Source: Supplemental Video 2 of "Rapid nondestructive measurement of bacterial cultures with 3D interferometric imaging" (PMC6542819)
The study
The authors use white-light interferometry (WLI), a label-free optical method that maps surface height with 3-5 nm vertical resolution, to image live bacteria on agar plates. They work with Pseudomonas fluorescens and Bacillus thuringiensis.

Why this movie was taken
It is the full high-magnification time series of one spot on an agar plate spotted with diluted P. fluorescens culture; the first image, 1 h after plating, is centred on what the paper identifies as a single cell. No stain or treatment is used. Single panel, a 3D surface rendering. Colour is false colour for surface height, not fluorescence: dark blue -0.2 µm, through green and yellow, to red 1.2 µm. 50x objective with 2x field lens. Scale bar 10 µm. The printed clock runs from 1.00 to 11.00 hrs; the interval is not stated, and images are repeated in the file. Agar background was flattened by filtering. WLI often cannot read height on steep slopes, and drying agar can shift the view; frames were aligned afterwards.

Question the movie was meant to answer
How do the shape, extent, height and surface texture of the object on the agar change, if at all, over the recording?

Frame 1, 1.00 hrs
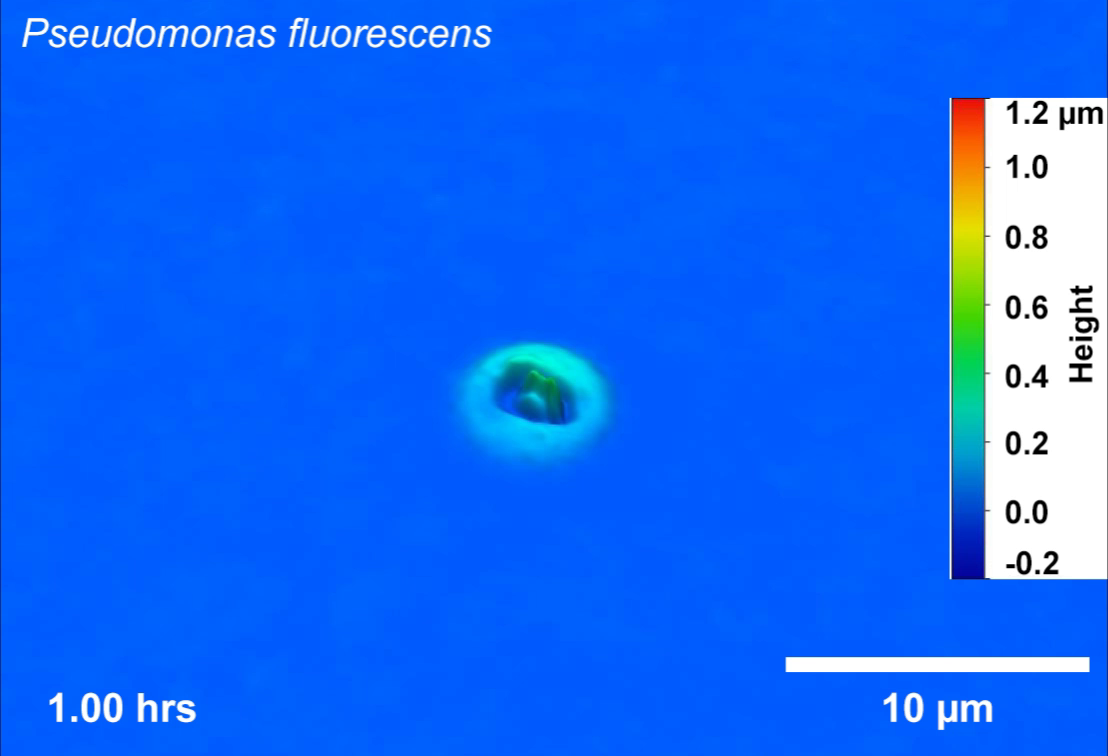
A single *Pseudomonas fluorescens* cell, as the paper identifies it, sits on nutrient agar one hour after plating. This Gram-negative rod is typically under 1 µm wide and a few µm long; it elongates by inserting new envelope along its sides and divides by binary fission. On agar it draws nutrients and water from the gel below and oxygen from the air above. Daughter cells usually stay together, spreading first as a monolayer and later stacking when pushing outward becomes harder than climbing. Surface height therefore reports both footprint and layering, and the experiment asks whether this founder will build a colony.

For now the founder stands alone on otherwise flat agar. A smooth collar about 5 µm across rises roughly 0.2-0.3 µm around a core nearly 3 µm wide, where ridges reach about 0.4-0.5 µm. The collar is wider than one rod, so it is probably a meniscus of water held against the cell by capillarity, perhaps with some secreted material. The core probably marks the cell body, but its dark moat and jagged ridges likely reflect steep flanks that the interferometer cannot read, so they are not evidence of a pit or of septation. One frame cannot show whether the cell is growing yet.

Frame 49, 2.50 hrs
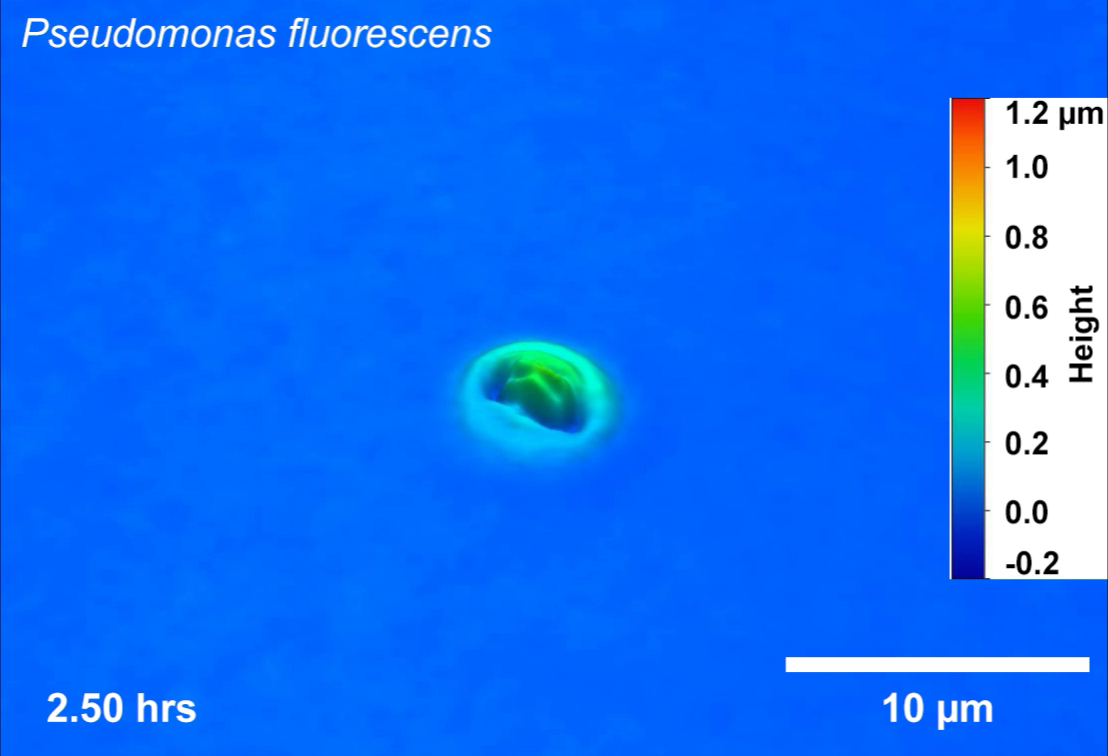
The founder cell is probably growing, adding mass in its core while its wet footprint widens slowly. The core lengthens from about 2.7 to 3.4 µm, and its separate narrow ridges give way to a broader, more continuous crest that rises from about 0.4 to 0.5 µm, almost all after 1.5 h. The collar's outer edge moves out over the same period, from about 5 to 5.6 µm across, roughly a fifth more area, and one flank rises toward 0.4 µm.

This slow start would fit a cell leaving lag phase: in bacteria generally, a cell moved to fresh medium first rebuilds ribosomes and enzymes, then elongates, with turgor stretching the wall as new peptidoglycan is inserted. A longer, bulkier body would also lift and push out the water film pinned around it, which may explain the taller, slightly wider collar. Elongation and a first division into two touching cells would look alike here, so the crest's folds do not settle cell number. Better height readings on the steep flanks could account for part of the change in the core; a drying film would not be expected to widen.

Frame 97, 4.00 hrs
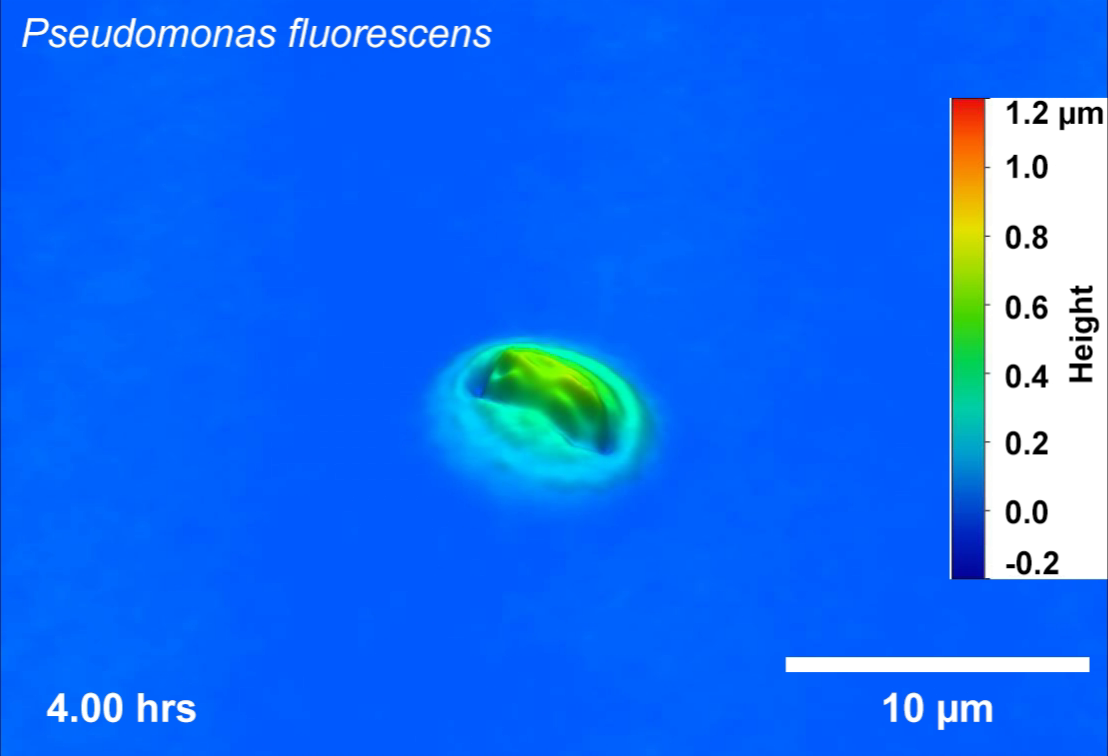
The founder is now growing outward as well as upward, and it has probably divided at least once. The core lengthens from about 3.4 to nearly 5 µm and its crest rises from about 0.5 to roughly 0.7 µm. The collar widens from about 5.5 to 7.5 µm, with each half-hour step larger than the last. That acceleration is what exponential growth would give after lag, as new envelope and cytoplasm make still more. A drying film would tend to shrink, so drying alone no longer explains the changes.

A core this long exceeds most single *P. fluorescens* rods, so two or more daughters are probably lying in contact, although I see no clear septum. The crest is still about one rod thick, so a monolayer suffices. The water film probably widens as its enclosed cells push outward. Its broader flank has gained an uneven rise of about 0.3 µm, perhaps from a submerged daughter or secreted polymer.

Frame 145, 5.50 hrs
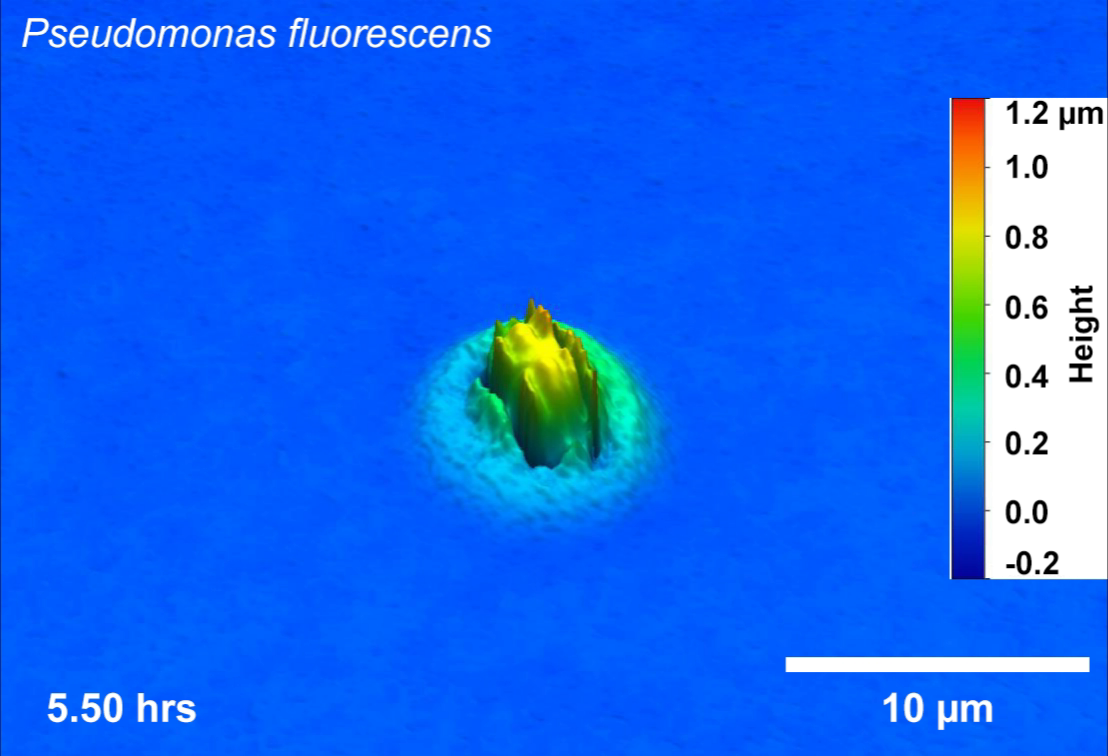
The founder's descendants are now a compact microcolony that probably grows more by packing and thickening than by spreading. The core changes from a long bar to a stubbier mound, broadening across its former short axis while its length stays just under 5 µm. In other rod-shaped bacteria, the first daughters often slide alongside one another because end-to-end pushing buckles the line while adhesion holds the cells together; that may be happening here, although I see no cell boundaries.

The summit rises from about 0.7 to 0.8-0.9 µm. Tilted cells, early overlap or a thicker wet film could explain this, so a second layer is not established; the sharp, higher spikes probably come from unreadable steep flanks. The collar widens from 7.5 to about 8.3 µm, mostly by 5.0 h, then levels off, so its earlier acceleration has not continued. Its new roughness appears on bare agar too, suggesting an imaging change rather than secretion; that change may also exaggerate the mound's relief.

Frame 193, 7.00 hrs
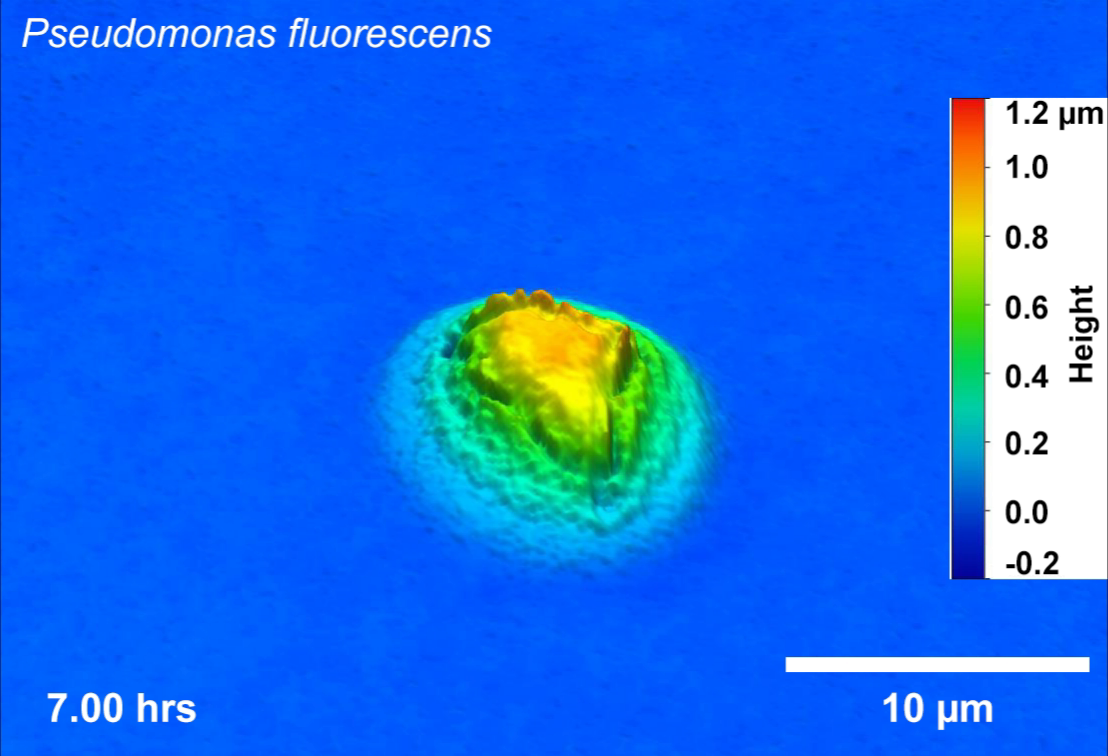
The microcolony is now spreading outward in earnest, so the levelling-off I noted at 5.5 h was only a pause. Its collar widens from about 8.3 to 11.3 µm, nearly doubling the enclosed area in 1.5 h, while the summit rises only from about 0.8-0.9 to 0.9-1.0 µm. The narrow core becomes a broad plateau, wide at one end and tapering at the other. Dividing rods are probably pushing their neighbours sideways, with little stacking: a complete second layer should add roughly another cell thickness, although cells pressed into soft agar could hide some height.

Between 6.0 and 6.5 h, much of the moat gives way to sloping shoulders at about 0.3-0.6 µm. Water drawn from the gel, perhaps held by secreted polymer, may now fill in around the cells, or daughters may lie beneath it. Gentler slopes are also easier for the interferometer to read, so part of this filling may be recovered signal. No individual cells are resolved, so their number stays unknown.

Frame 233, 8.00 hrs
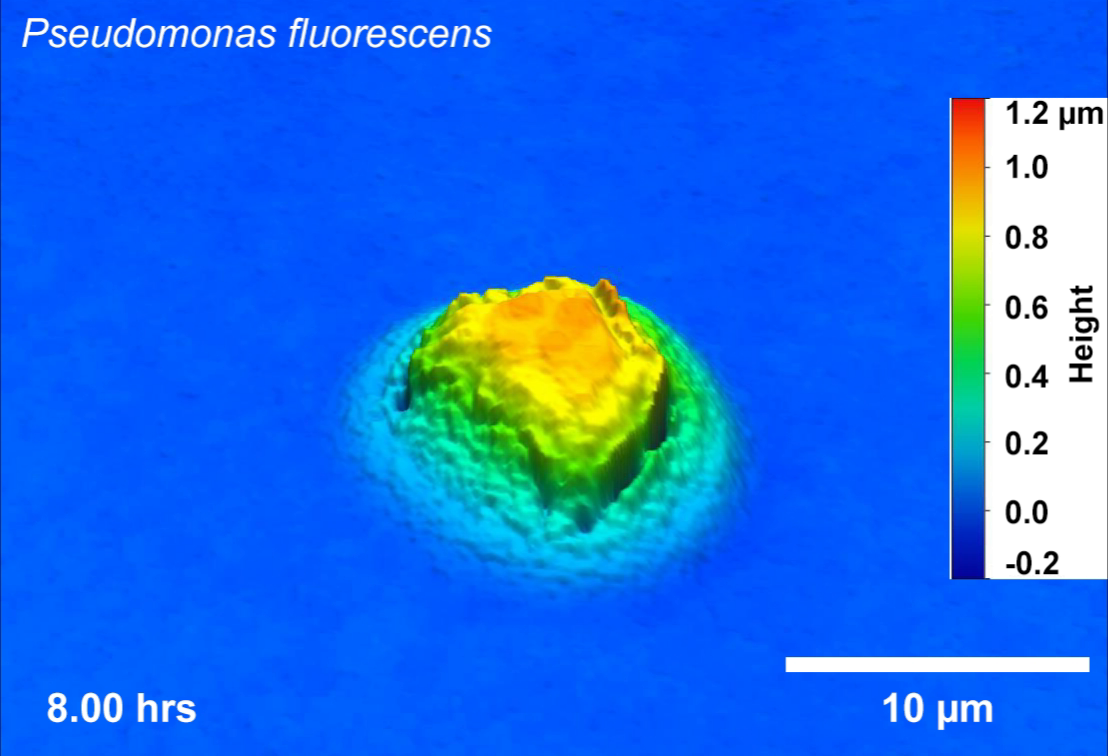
The microcolony is probably growing as a widening, nearly single-thickness sheet of dividing rods. Its raised plateau broadens from about 6.3 to 8.9 µm, mostly after 7.25 h, while the summit stays near 0.9-1.0 µm. The film-like collar widens less, from about 11.5 to 13.6 µm, so the plateau claims more of the footprint. With height this steady, plateau area roughly tracks biomass, and it grows by at least half in an hour, plausible for one round of division across much of the population.

One rounded patch near 0.95 µm becomes several by 8.0 h. Crowded cells may be lifting slightly where neighbours resist being pushed outward, but less than 0.1 µm of relief is far short of a second layer, and no cells are resolved.

Steep drops around the plateau reappear at 7.25 h, ease and return, so the moat filling I attributed partly to water by 7.0 h was probably mostly recovered height signal.

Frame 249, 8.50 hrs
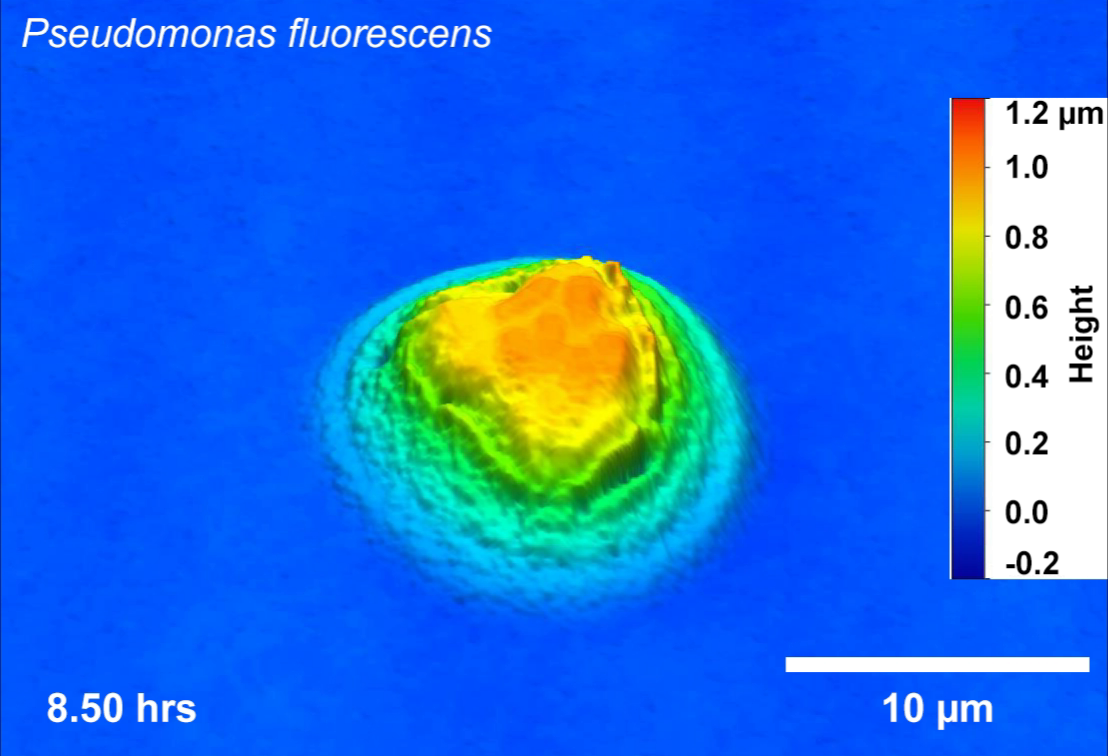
The microcolony is spreading at its margin and in its plateau together, as expected if cells throughout the sheet keep growing and dividing. Across its broad side the plateau gains only a few hundred nanometres to about 1 µm, reaching roughly 9 µm, but along the other axis it lengthens by nearly a fifth, so its raised area grows by about 40% in half an hour. The collar widens from about 13.6 to 15 µm and gains about 30% in area. The cells' expansion is therefore directional for the moment, perhaps because aligned rods push mainly along their long axes.

Shoulders at about 0.3-0.6 µm broaden around the plateau and much of the steep drop fills in, mostly by 8.25 h. Some of that is probably recovered height signal again, which may inflate the plateau's gain at its edge; the advancing outer edge is not so easily explained this way. New daughters may be slipping out beneath the film, or secreted polymer may be drawing water from the agar; the surface cannot separate these.

On top, several rounded patches about 1-1.5 µm across sharpen near 0.95-1.0 µm, beside a lower lobe near 0.85 µm. They could be cell ends or short groups lifted by crowding, but the small step does not establish a second layer.

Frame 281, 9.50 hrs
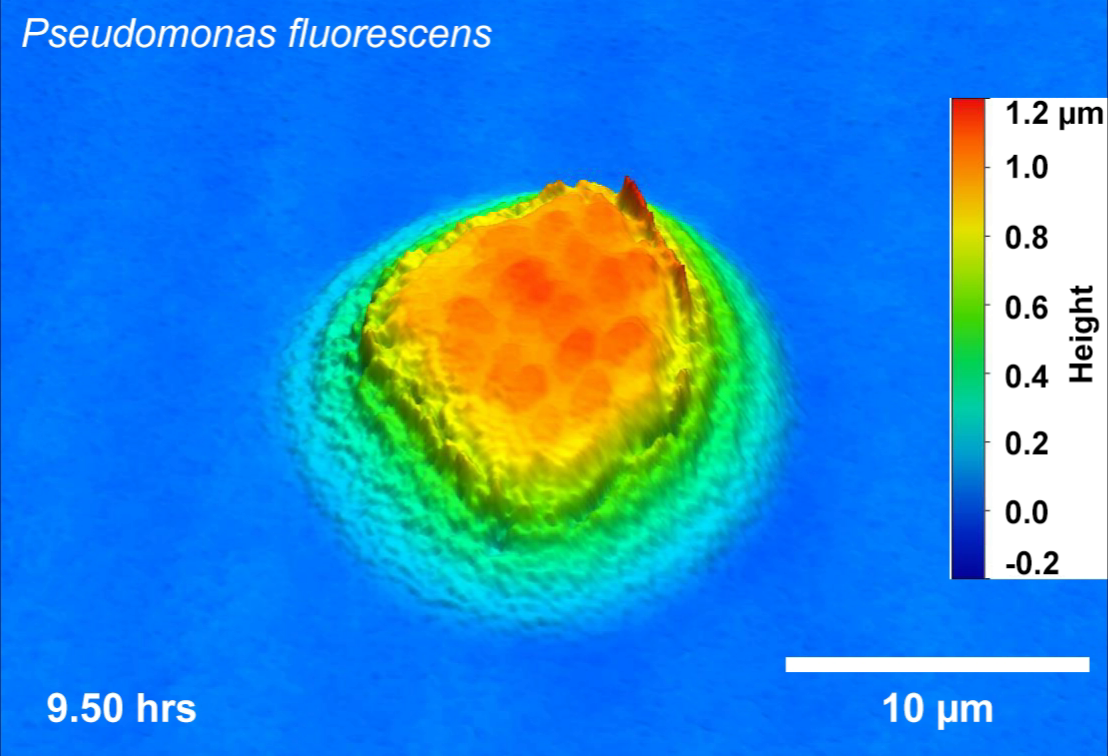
The microcolony keeps spreading on both fronts, which suggests its cells are still growing and dividing. Its plateau broadens from about 9 to 11.5 µm and gains roughly 80% in area over the hour, while the collar widens from 15 to about 17 µm and gains a little under half, so the plateau takes a growing share of the footprint. That is what a fringe of fairly constant width around an expanding cell sheet would give. The moving outer edge shows that the surrounding film advances too.

The plateau reads about 1.0 µm by 9.0 h, but bare agar shifts upward at the same time by roughly 0.05-0.1 µm, so much of this rise is a baseline change rather than thickening. The former lower lobe is different: it comes level with its neighbours, so cells there have probably filled in or swelled beneath the film.

Several rounded patches, each about 1.5 µm across, now dot the whole plateau and keep a similar arrangement from 9.25 to 9.5 h, so they are probably real structures. Tilted rods or small groups lifted by crowding would fit, but their slight relief still gives no clear second layer.

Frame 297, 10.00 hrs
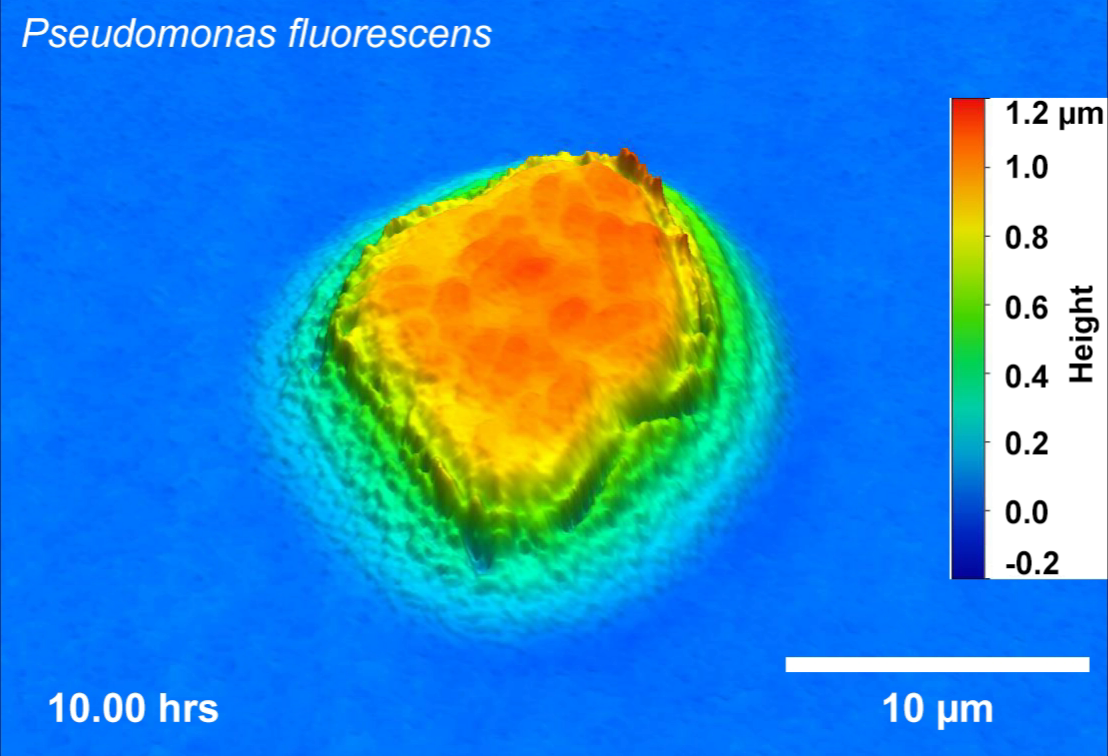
The microcolony is still gaining ground, but its cell-rich plateau is now advancing faster than the film around it. The plateau widens from about 11 to 12.5 µm, while the collar gains only about 1 µm, to roughly 18 µm. The summit ends near 1.0 µm after a brief small rise, so growth remains mainly sideways.

The colony's advance has become uneven. A slight indentation on one flank deepens into a notch between two lobes, mostly after 9.75 h. Rods in groups with different alignments probably push outward at different rates, leaving a gap where their growth directions diverge. Returning steep drops exaggerate the relief here, but the plateau edge itself curves inward.

Several raised patches keep recognisable relative positions throughout the half hour, and more become distinct toward the flanks. This favours a cohesive, slowly rearranging sheet over freely swimming cells. The patches could still be tilted rods or groups lifted by crowding; no second layer is established.

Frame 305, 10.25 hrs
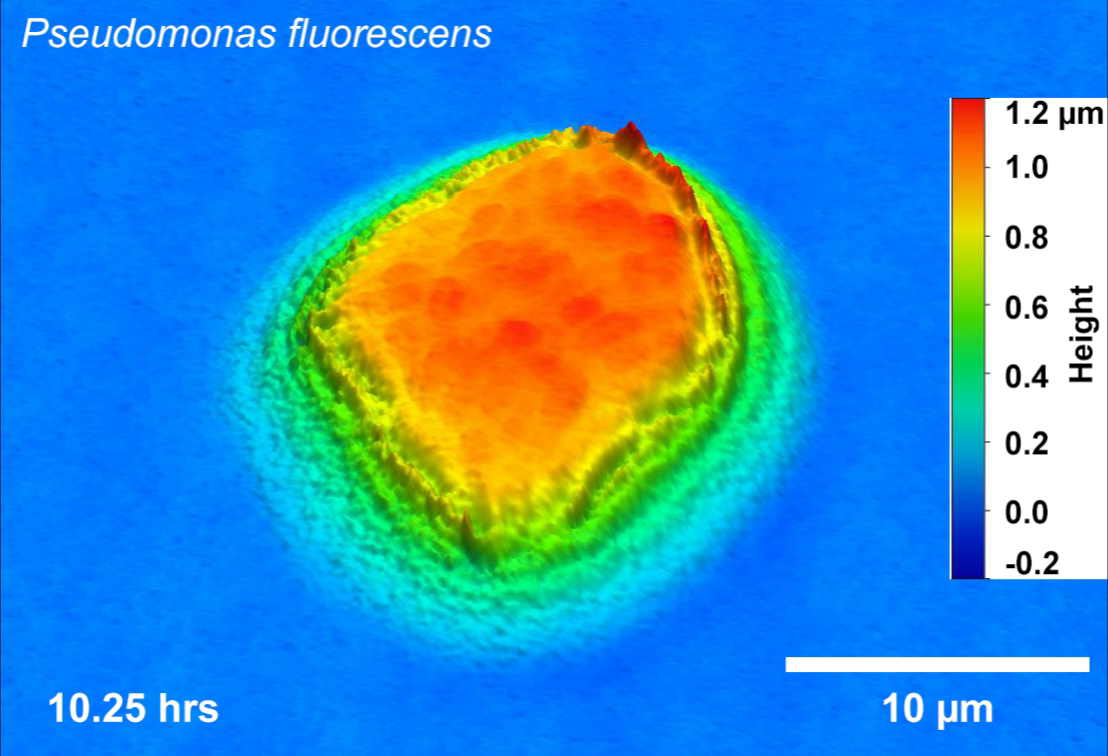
The microcolony is spreading quickly on both fronts: its plateau widens from about 12.5 to nearly 14 µm and its film-like collar from 18 to almost 20 µm. Continued division probably drives this, but a gain of over 20% in plateau area in 15 minutes is fast for *P. fluorescens*, so wetting and better height readings at the rim probably contribute.

The notch between the two lobes has largely filled, leaving a shallow bend. Daughters may have pushed into the gap, but nearby steep drops softened too. My explanation of the notch by diverging growth directions therefore now looks weaker.

The plateau rises slightly, to about 1.0-1.05 µm, with patches near 1.1 µm. Crowding or swelling would fit, though a small baseline shift may contribute, and this is still no second layer. Several central patches keep their arrangement, some perhaps moving slightly apart, as expected if interior cells also grow and push the sheet outward.

